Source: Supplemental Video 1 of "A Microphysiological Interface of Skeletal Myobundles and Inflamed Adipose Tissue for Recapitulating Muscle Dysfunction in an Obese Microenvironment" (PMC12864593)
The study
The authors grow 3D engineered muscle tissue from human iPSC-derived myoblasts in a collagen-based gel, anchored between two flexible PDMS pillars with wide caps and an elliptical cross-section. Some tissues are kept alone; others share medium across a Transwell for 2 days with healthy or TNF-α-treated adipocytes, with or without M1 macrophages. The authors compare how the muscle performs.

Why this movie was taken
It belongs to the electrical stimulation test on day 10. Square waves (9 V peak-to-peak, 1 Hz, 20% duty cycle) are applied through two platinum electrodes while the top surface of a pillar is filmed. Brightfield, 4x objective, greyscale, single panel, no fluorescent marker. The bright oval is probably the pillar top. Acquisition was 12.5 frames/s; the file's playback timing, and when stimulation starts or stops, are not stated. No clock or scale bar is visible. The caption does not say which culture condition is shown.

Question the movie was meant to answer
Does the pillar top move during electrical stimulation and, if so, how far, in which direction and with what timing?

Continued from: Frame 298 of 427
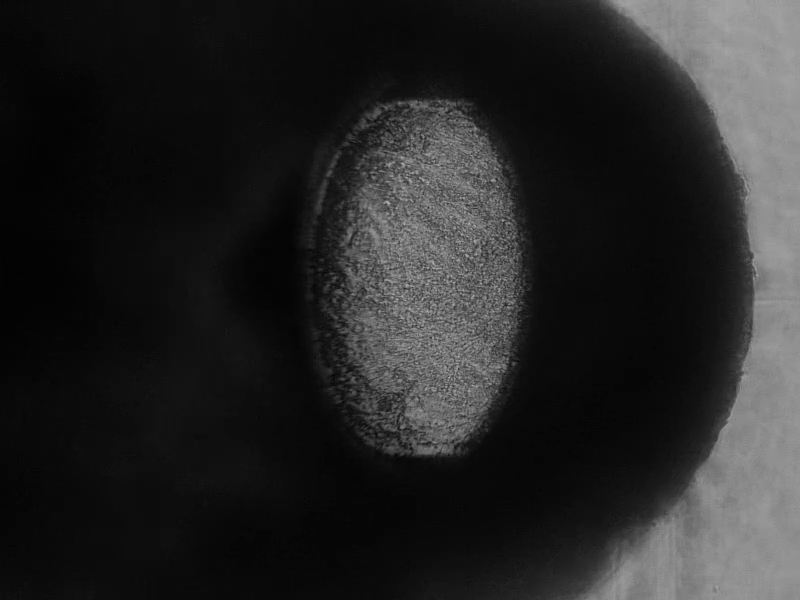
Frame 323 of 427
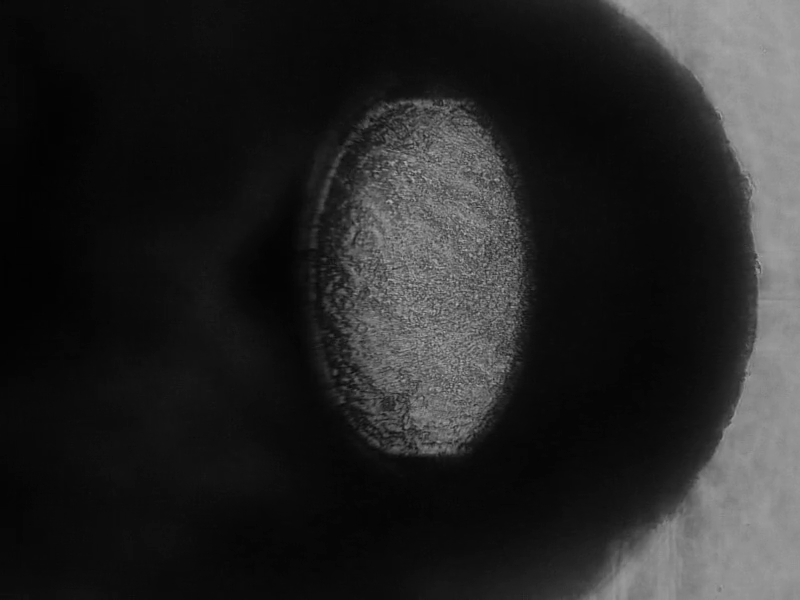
The muscle holds its fourth contraction and then begins to relax, and the pillar's stored elastic energy starts carrying the tissue outward. The pillar top gains slightly, keeps its inward position for about half the interval, and then returns by about 1.5% of the oval's short axis from its peak while the inner rim brightens. The free margin starts from a smaller shift and recovers faster. Roughly 3% of the pillar's offset remains, and the recoil is still under way.

Release begins about 20 file frames after this pull's onset, much as in the third cycle. This repeatable duration suggests that similar calcium release and clearance, followed by cross-bridge detachment, recur each time. With images held for about five file frames, the delay is about 0.3 s, so force would outlast a 200 ms pulse slightly, as expected if calcium clearance or detachment lags behind excitation.

The interval lasts about 0.4 s, so no new response is due at 1 Hz. A regular rhythm predicts a fifth pull around frames 360–365.

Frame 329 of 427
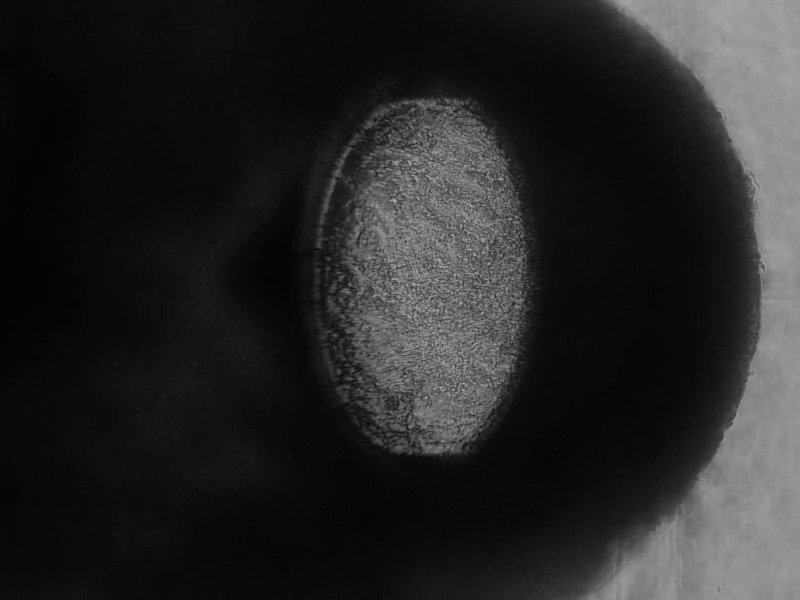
The muscle is still relaxing from its fourth contraction, and the pillar's recoil keeps drawing the tissue outward. The pillar top shifts by a further 2% of the oval's short axis while the inner rim brightens, as the pillar straightens. Roughly 1–1.5% of its inward offset remains. The free margin has already reached its resting position, so it leads the pillar as in the previous cycles, and the gel between them probably yields slightly.

The return is one-directional, with no hold or renewed pull. Cross-bridges are probably still detaching as calcium is pumped back into the sarcoplasmic reticulum. The slow creep seen late in earlier cycles is not yet distinct, although the small remaining deflection leaves little elastic force to drive further return.

The interval covers only two new acquired images, about 0.1–0.2 s at 12.5 images/s, so this is a short stretch of one twitch's decay. The fifth pull is not yet due.

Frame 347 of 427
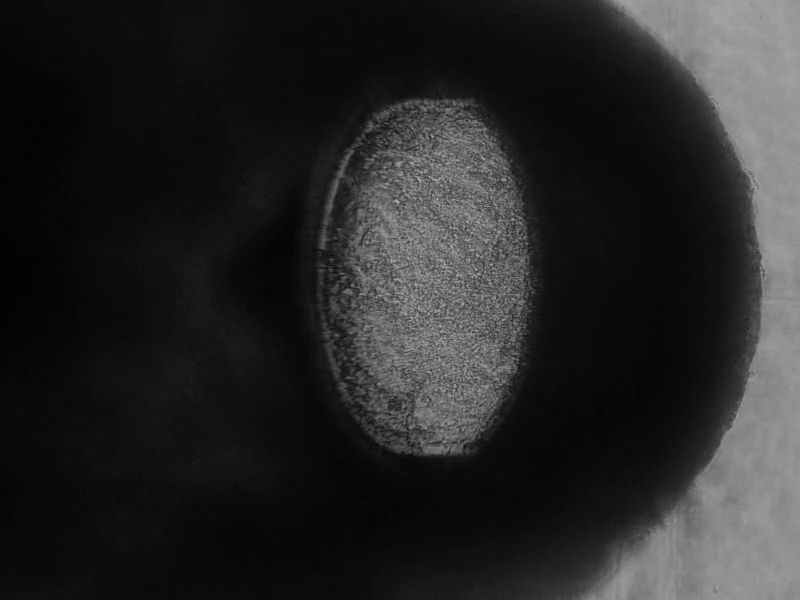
The muscle has reached the slow tail of its fourth relaxation, and the pillar is back at its resting position. The pillar top drifts outward by about 1–1.5% of the oval's short axis while the inner rim brightens a little more. The free margin, already home, shows little net movement. Any remaining offset is too small to resolve. The late creep that was not yet distinct in the last note is now visible, so this release follows the fast-then-slow course of the earlier ones. Probably few active cross-bridges remain, with the collagen's viscoelastic recovery setting the final pace.

This return means the muscle shows no growing contracture or gel slippage over four cycles. No fifth pull has begun, as expected before the predicted window of frames 360–365. Allowing for held images, the interval lasts about 0.3 s and ends about 0.9 s after the fourth onset, so the muscle is resting between responses that recur at nearly the pulse rate.

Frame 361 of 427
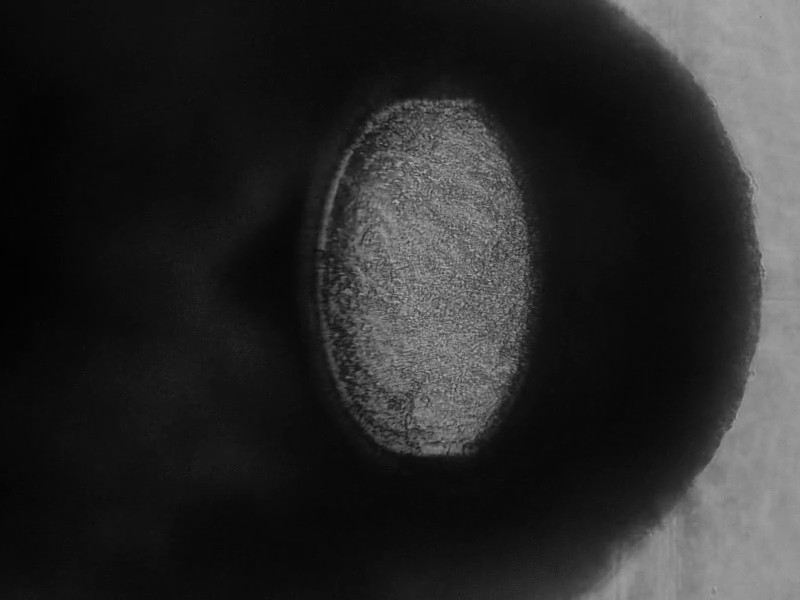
The muscle stays relaxed, with no resolvable net movement: the pillar top and the tissue's free margin hold their positions and the inner rim keeps its brightness. The late creep has therefore run its course, or fallen below what can be resolved. Few cross-bridges are probably still driving shortening, leaving resting cell and matrix tension in balance with the pillar's elastic resistance, close to the starting baseline.

No fifth pull has begun, and the predicted window of frames 360–365 has only just opened. By now 68 file frames, about 1.1 s at 12.5 acquired images/s, have elapsed since the fourth onset, against earlier intervals of 67–72, so the rhythm is not broken. A pull within the next few frames would support it; continued rest would suggest that stimulation has ended, that the muscle missed a response, or that a spontaneous rhythm has lapsed.

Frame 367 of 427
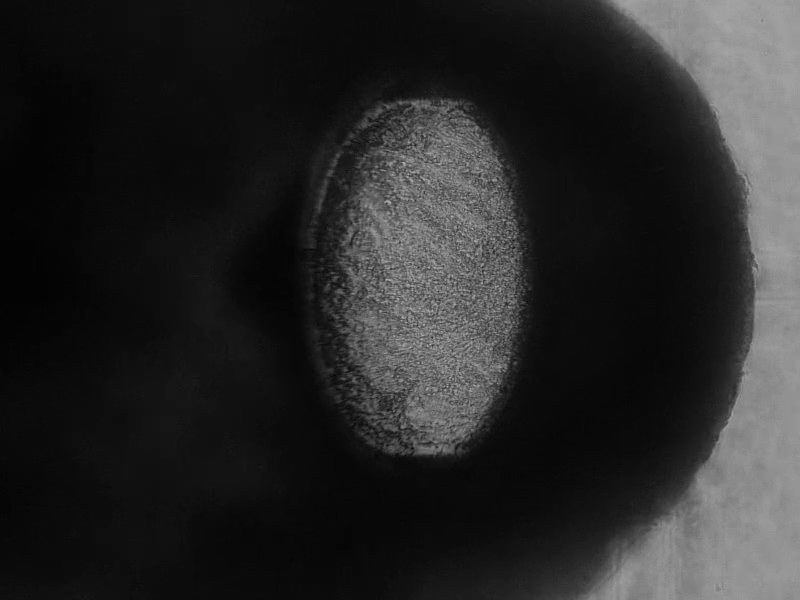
The muscle has started its fifth contraction, bending the pillar inward from rest. The pillar top moves by about 4–4.5% of the oval's short axis and the free margin by about 3%, while the inner rim dims as in earlier pulls. The excursion is close to the third and fourth at the same stage, so successive responses show no clear fatigue. Re-excited myotubes are probably releasing calcium and forming force-bearing cross-bridges.

More than half of the shift appears in one new image, at frame 362, and the rest in the next. The onset is therefore tightly placed, 69 file frames after the fourth and inside the predicted window. This sustained regularity strengthens the case for pacing, although a regular spontaneous rhythm is not excluded.

The four intervals are 67, 69, 72 and 69 file frames, or 14–15 acquired images, since each is held for about five frames. At 12.5 images/s that averages about 1.15 s, near one response per 1 Hz pulse but some 15% long. The true frame rate or pulse rate may differ slightly from the stated values. The rise of about 0.1–0.2 s is plausible for a skeletal twitch.

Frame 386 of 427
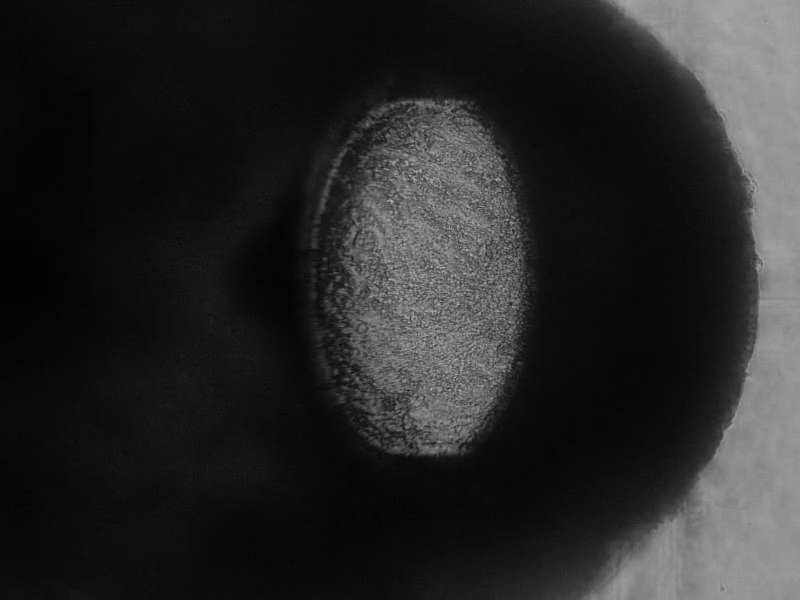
The muscle sustains its fifth contraction and then begins to relax, so the pillar's stored elastic energy starts to carry the tissue outward. The pillar top gains slightly, stays almost still for roughly the first half of the interval, and then shifts outward by about 1.5% of the oval's short axis while the inner rim starts to brighten. About 3% of its inward offset remains, but only about 1% at the free margin, which again leads the recoil. Release is still under way.

Relaxation starts about 20 file frames, or roughly 0.3 s, after this pull's onset, in line with the third and fourth cycles. The hold probably reflects a balance of cross-bridge force against recoil, which tips as calcium falls. Its stable length means relaxation is not visibly slowing, as it often does in fatigued skeletal muscle.

Allowing for held images, the interval lasts about 0.3 s, so no fresh twitch is due. At the observed intervals, a sixth pull would fall around frames 429–434, just beyond the movie's end, so the rest of the recording can test only recovery, not rhythm.

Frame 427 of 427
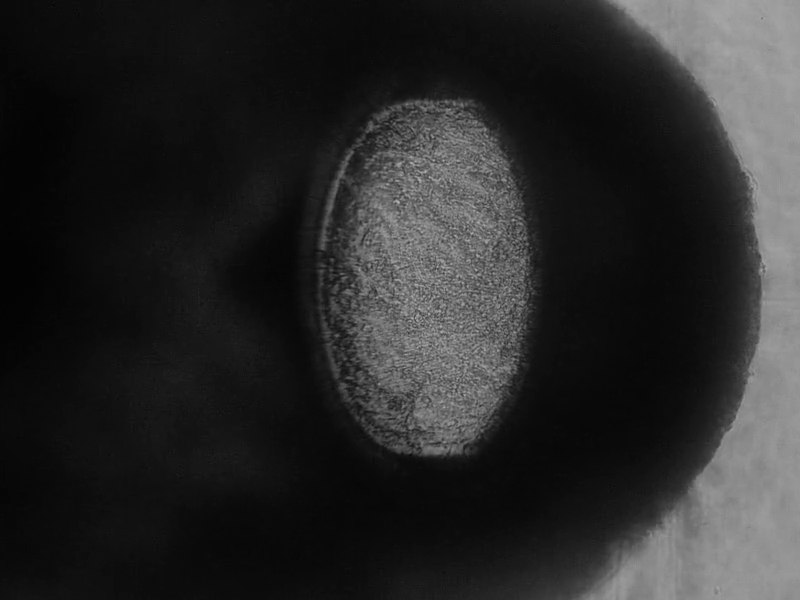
The muscle completes its fifth relaxation, and the pillar's stored elastic energy returns the tissue to rest. The pillar top moves outward by about 3% of the oval's short axis and the free margin by about 1%, while the inner rim brightens, leaving no resolvable offset. Most of the return comes in the first half and then nearly stops, as expected if cross-bridges detach while calcium is cleared and recoil weakens as the pillar straightens.

Only 65 file frames, about 1.1 s, have passed since the fifth onset, less than any earlier interval, so the absence of a sixth pull does not break the rhythm.

Across the movie, the muscle bends the pillar reversibly inward five times, first by about 8–9% of the short axis and later by about 4.5–5% each, with fast onset and slower release, and with a brief hold after every pull but the first. The free margin keeps step with the pillar at first, but moves progressively less than it and returns earlier in later cycles, so the gel around the pillar probably yields a little more. With each acquired image held for about five file frames, the pulls recur about every 1.15 s at 12.5 images/s. One response per 1 Hz pulse is therefore probable, but needs a stimulus trace to confirm.

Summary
The engineered muscle, a collagen gel of iPSC-derived muscle cells, grips an elastic pillar that bends along the tissue's long axis. Myotube shortening pulls the pillar inward, and its stored elastic energy pulls the tissue back out as force falls. Calcium release and reuptake probably drive this, but neither was imaged.

The muscle is still through frame 84. It then contracts five times, with onsets at about frames 85, 152, 221, 293 and 362. The first pull displaces the pillar by about 8–9% of the oval's short axis. Later pulls each add about 4.5–5% and peak at 6%, falling to just under 5%, from the starting position as the small offset left by the first pull disappears. By frame 427 no offset can be resolved, so the movement is reversible. The file holds each acquired image for about five frames (4.8–4.9 on average), so 12.5 images/s corresponds to about 60 file frames/s and the whole movie to about 7 s. Onsets are 67–72 file frames apart, or about 1.1–1.2 s. Each pull peaks within about 0.2 s. The first starts to recoil at once; later ones hold and begin releasing about 0.3 s after onset, with a slow tail.

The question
The movie largely answers this. The pillar top clearly moves, inward along the tissue's long axis toward the presumed second pillar. Compare rest (frame 1) with frames 95, 162, 231, 303 and 372 for the peaks, and frames 149, 220, 289, 347 and 427 for recovery. A deeper shadow barely shifts while the pillar moves, arguing against stage drift. The free tissue margin moves with the pillar in the first cycle, then progressively less, and returns earlier, so the pillar is the better readout. Relative distance is measurable, but without a scale bar absolute distance and force are not. The rhythm is regular and near 1 Hz, about 15% slower than stated, which small errors in the frame or pulse rate could explain. The study's second movie shows repeated pulls at a similar average spacing, about 71 file frames, also after a quiet start. A shared rhythm favours electrical pacing, but without a stimulus trace it is not proven.

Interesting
1. The first contraction is nearly twice as large as later ones. It rises smoothly over three acquired images, with no sign of two separate responses, and the first pull is also the largest in the second movie. Rested myotubes may release more calcium, or stretched collagen may need time to recover. The size difference is clear, its cause a guess. Repeat trains after different rests, with calcium imaging and a synchronised stimulus trace.

2. After the first pull, the muscle holds for about three acquired images before releasing, then relaxes fast and finally slowly, with half-relaxation about 0.3–0.4 s after the peak. More mature iPSC-derived engineered muscle half-relaxes in about 0.15 s (PMC9745484), and cultured human myotubes clear calcium about six times more slowly than adult fibres (PMC4545874). Slow calcium reuptake, the long 200 ms pulse or slow cross-bridge detachment could set the hold, and collagen viscoelasticity the tail. The pattern is well supported, though coarsely sampled, and its causes are uncertain. Film faster, vary pulse width, inhibit SERCA, and release a passively bent pillar with myosin blocked.

3. The muscle shows no visible beating before the first pull, then later pulls of similar excursion with no clear fatigue. The quiet baseline lasts only about 1.4 s, little longer than one cycle, so it says little about spontaneous activity, and five cycles say little about endurance. Record long unstimulated periods, shift pulse frequency to test whether contractions follow, then stimulate for many minutes.

